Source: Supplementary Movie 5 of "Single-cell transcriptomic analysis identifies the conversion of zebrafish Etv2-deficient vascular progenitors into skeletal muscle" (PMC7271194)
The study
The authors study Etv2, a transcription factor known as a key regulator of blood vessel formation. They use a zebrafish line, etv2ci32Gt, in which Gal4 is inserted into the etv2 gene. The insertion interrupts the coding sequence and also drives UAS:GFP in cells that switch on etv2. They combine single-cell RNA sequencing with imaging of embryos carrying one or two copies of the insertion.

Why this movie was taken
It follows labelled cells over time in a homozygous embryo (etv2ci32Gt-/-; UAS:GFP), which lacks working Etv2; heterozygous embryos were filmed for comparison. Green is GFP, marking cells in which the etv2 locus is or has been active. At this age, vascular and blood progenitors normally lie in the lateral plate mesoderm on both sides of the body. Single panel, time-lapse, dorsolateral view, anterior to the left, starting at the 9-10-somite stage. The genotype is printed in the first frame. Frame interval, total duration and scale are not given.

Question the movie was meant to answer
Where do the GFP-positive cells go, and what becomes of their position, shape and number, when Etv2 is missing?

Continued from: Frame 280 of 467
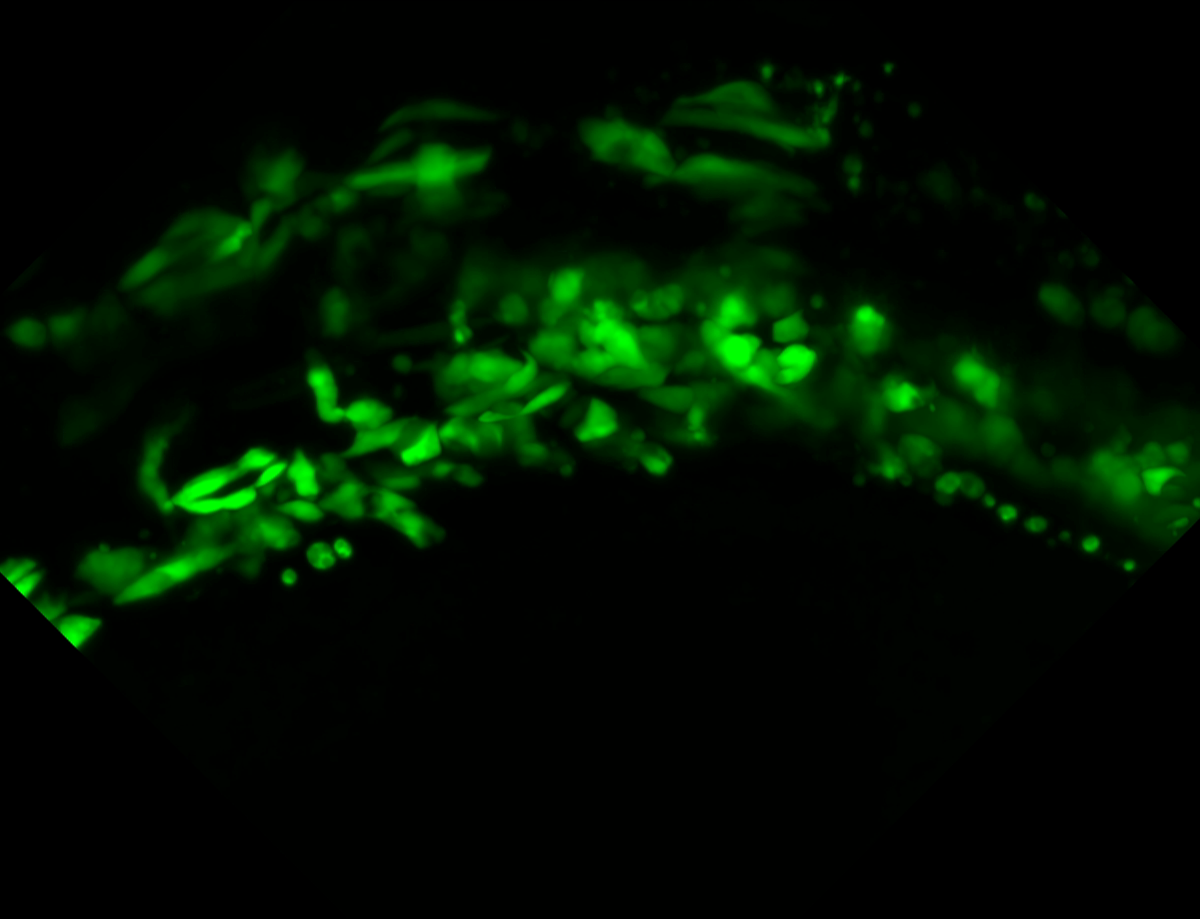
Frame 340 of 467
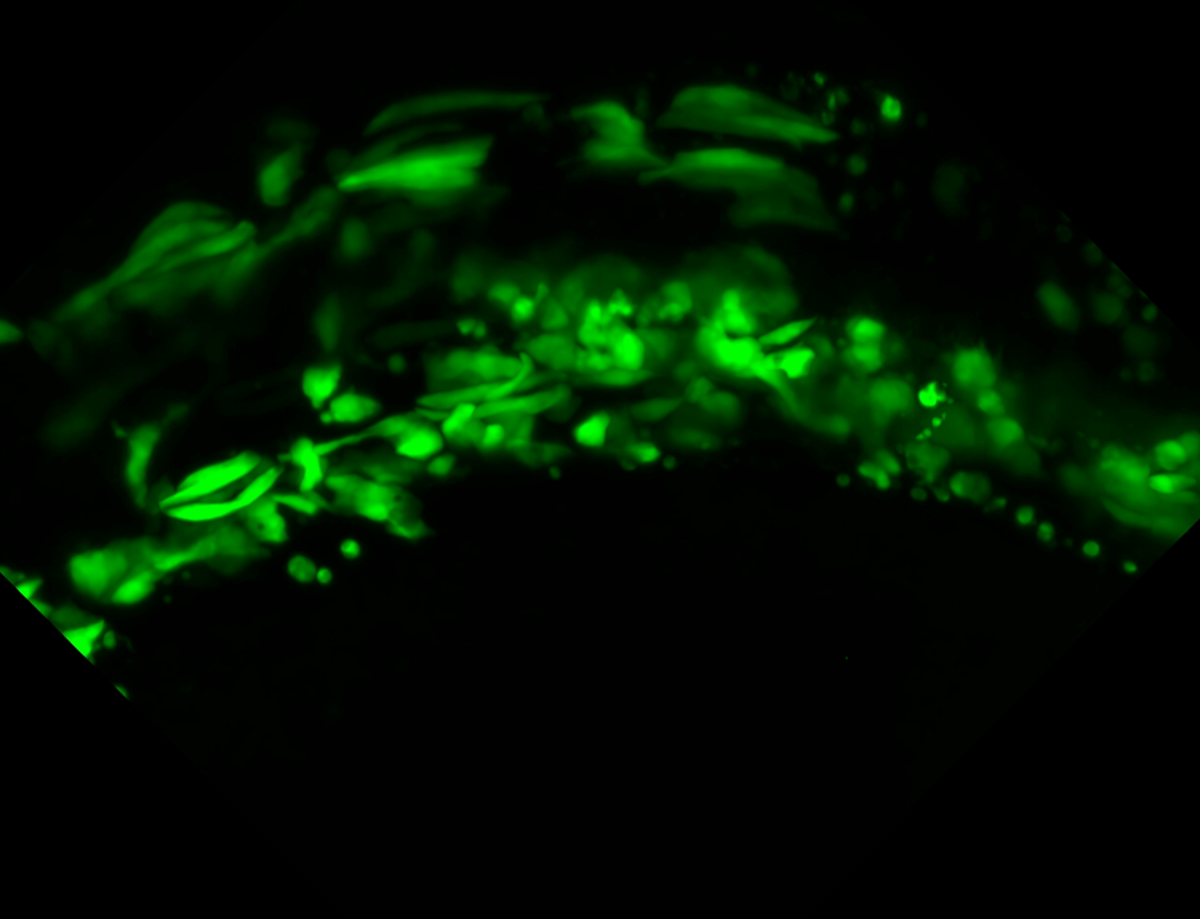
The far-strip survivors are maturing into fibre-like cells, now the strongest sign of a muscle-like fate. Stacked cells thicken and taper along the body axis, and the posterior ends of one mid-strip group line up obliquely, as if stopping at a somite boundary. No muscle marker confirms this. The same elongation is now clear on the near side, where slender parallel cells lengthen along the middle of the band.

Other near-band cells remain viable and motile. One spindle seems to give rise to two similar round cells early on, which soon lengthen again: probably a division, unlike the uneven fragments seen elsewhere. A thin process then extends anteriorly until it appears to touch an angular neighbour. The two strap-like cells further forward keep their slit, so it is not a passing gap, but it connects to no channel and shows no evident lumen.

Death continues posteriorly, where a bright cell breaks into small bodies and leaves a round remnant trailing tiny dots. The cluster between the strips also turns lumpier, perhaps with debris among living cells, and still makes no vascular cord.

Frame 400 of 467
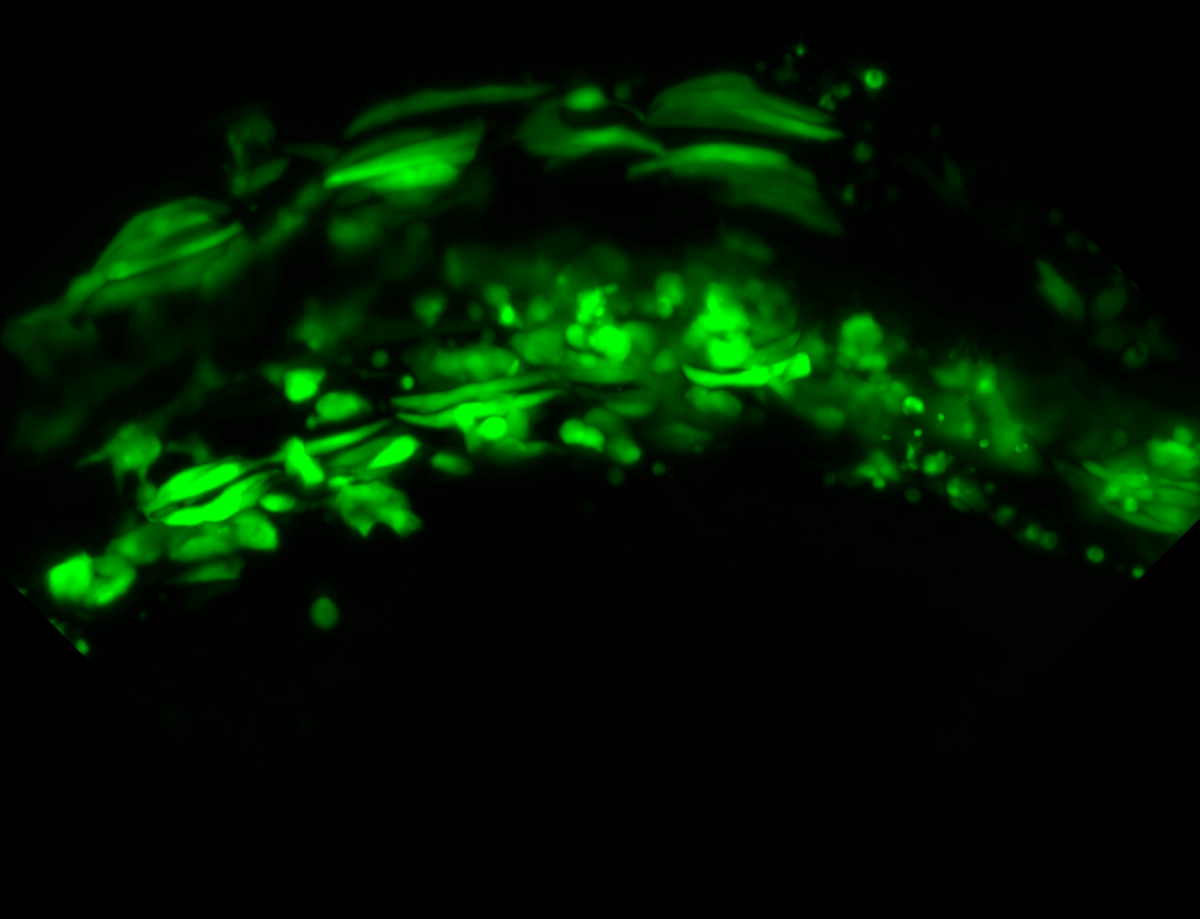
Fibre-like elongation keeps spreading on both sides of the embryo. In the far strip, an irregular cell between two of the stacks resolves into an axis-aligned spindle beside a rounder cell. In the middle of the near band, thin parallel spindles go on lengthening, and a long, curved cell emerges late from a lumpy cluster. At the posterior end of the near band, a dense cell mass opens into slender, parallel, axis-aligned cells with a few bright fragments among them. This is consistent with a muscle-like fate on both sides, though near-band shapes are less regular and no marker confirms it.

Other survivors diverge. An upright anterior cell becomes star-shaped with several processes, and a yolk-side group turns ragged, so protrusion continues without directed vessel assembly. The slit between the strap-like cells narrows, weakening the case for an early lumen.

Death and clearance continue: the posterior remnant splits into scattered dots. The mottled sphere loses one companion early, then clusters with the other and ends as a single body drifting over the yolk. Engulfment by a phagocyte would fit, but overlapping debris would too.

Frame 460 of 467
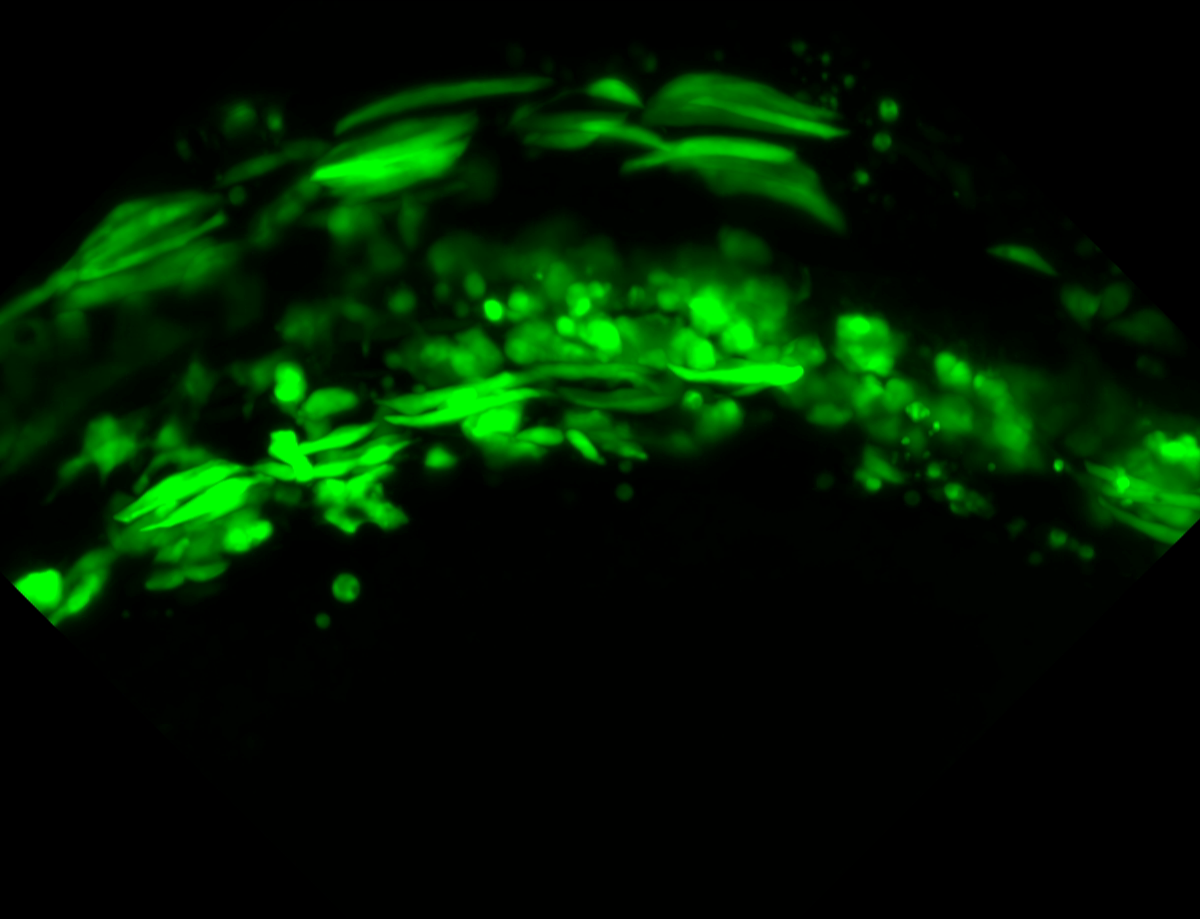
The surviving mutant progenitors are consolidating into fibre-like cells rather than vessels. The far-strip stacks barely change, suggesting a stable state, and further back an angular cell thins into an axis-aligned spindle. In the anterior near band, the two strap-like cells give way to a tight bundle of slender parallel cells and their slit is largely lost, so it was probably a gap between elongating cells, not an early lumen. Similar bundles lie along the mid-band and at its posterior end. A muscle-like fate now looks likely on both sides, still without a marker.

Not every survivor joins in. Between the strips, spiky clumps give way to separate rounded cells, and the yolk-side group becomes more ragged and perforated. Beside the anterior bundle, a spindle shortens and thickens, then is replaced by two similar cells end to end, probably a division; a bright neighbour rounds up and becomes two-lobed.

Dead-cell remains along the posterior yolk border become sparser and dimmer, consistent with clearance. The mottled sphere stays undivided with a small body nearby again, so debris or a phagocyte both remain possible. No continuous midline cord has formed, although a heterozygous embryo filmed in the same view builds one much earlier: without Etv2, reaching the midline region has not led to vessel assembly.

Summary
Etv2 normally commits lateral plate progenitors to vessel fate. Here Gal4 disrupts Etv2 while UAS:GFP keeps marking cells that activated its locus. Times are frame numbers, because no interval is given; each acquired image is held for about ten frames, so the movie has about 47 time points.

At frame 1, progenitors are already specified: a compact band lies along the yolk and a fainter strip opposite. By frame 60 the band loosens, the strips draw closer, partly perhaps through tissue convergence, and the first far-strip cells break into small bodies, probably by apoptosis. By frame 120 a deep sheet from the far side almost meets the near cells, a beaded row lies between them, and sharper clumps stay lateral. From 90 to 180 fragmentation spreads on both sides, and survivors begin elongating singly.

From 220 to 340 far-strip cells become long, tapered and stacked in parallel groups that look muscle-like, and near-band cells follow. By 460 similar bundles occupy the near side, rounded cells fill the region between the strips, and posterior debris is sparser. Early convergence thus occurs without Etv2, but cohesion, survival of some cells and vascular assembly fail.

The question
For position, cells leave the band and some reach the region between the strips (frames 60–120), yet no continuous vascular cord forms by 460. In a heterozygous embryo filmed in the same view (Movie 2), a similar approach ends in a continuous cord by roughly its 20th of 51 frames, and sprouts follow. Assembly, not the approach, is what differs.

For shape, many cells become axis-aligned and fibre-like, clearest at frames 340 and 460, while others stay rounded or irregular. No marker confirms muscle here. The heterozygote also makes a few fibres (about four on its far side late on, against roughly ten here), so losing Etv2 probably enlarges this outcome rather than creating it; one embryo of each genotype is a small comparison.

For number, fragmentation from about frame 30 onward, heaviest at 90–180, shows probable loss, offset by probable divisions near frames 300 and 460. Some small bodies also appear among lateral cells in the heterozygote, but no comparable debris line along its yolk border. Overlap, defocus, cells crossing the field edge and a display-brightness step at frame 236 prevent a count. In earlier work, etsrp-deficient embryos kept similar numbers of fli:gfp cells [PMC2654924].

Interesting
1. Far-strip fibres lie in groups of similar length with oblique ends (frames 340–460), suggesting somite-bounded muscle. Organisation is clear; fate is probable. They arise from clumps that stayed lateral while the deep sheet moved inward, so some could be paraxial cells that activated the locus, as the heterozygote's few fibres may be. A cell tracked in another mutant (Movie 4) does go from the lateral plate band to a fibre, so conversion can occur. Photoconvert single lateral plate cells, follow them, then stain for myosin and somite boundaries, comparing heterozygotes.

2. Death on the near side seems concentrated along the yolk side of the posterior band (frames 80–180), suggesting a local subset that needs Etv2, or lost neighbour contacts, to survive. Fragmentation is clear; apoptosis is likely; the spatial bias is moderately certain. Blood cells are one candidate, since gata1-positive cells in etsrp mutants are specified and later lost through apoptosis [PMC2654924]. Image a live caspase reporter with gata1, block apoptosis, and ask whether rescued cells become fibres. A macrophage reporter would test the mottled sphere, though loss of primitive myeloid cells without Etsrp makes a phagocyte less expected.

3. Rounded cells persist between the strips without elongating (frames 280–460). They could be blood progenitors, which form fairly normally at first without Etsrp [PMC2654924], or stalled angioblasts. Confidence is low. Test with gata1 and endothelial reporters plus lineage tracing.

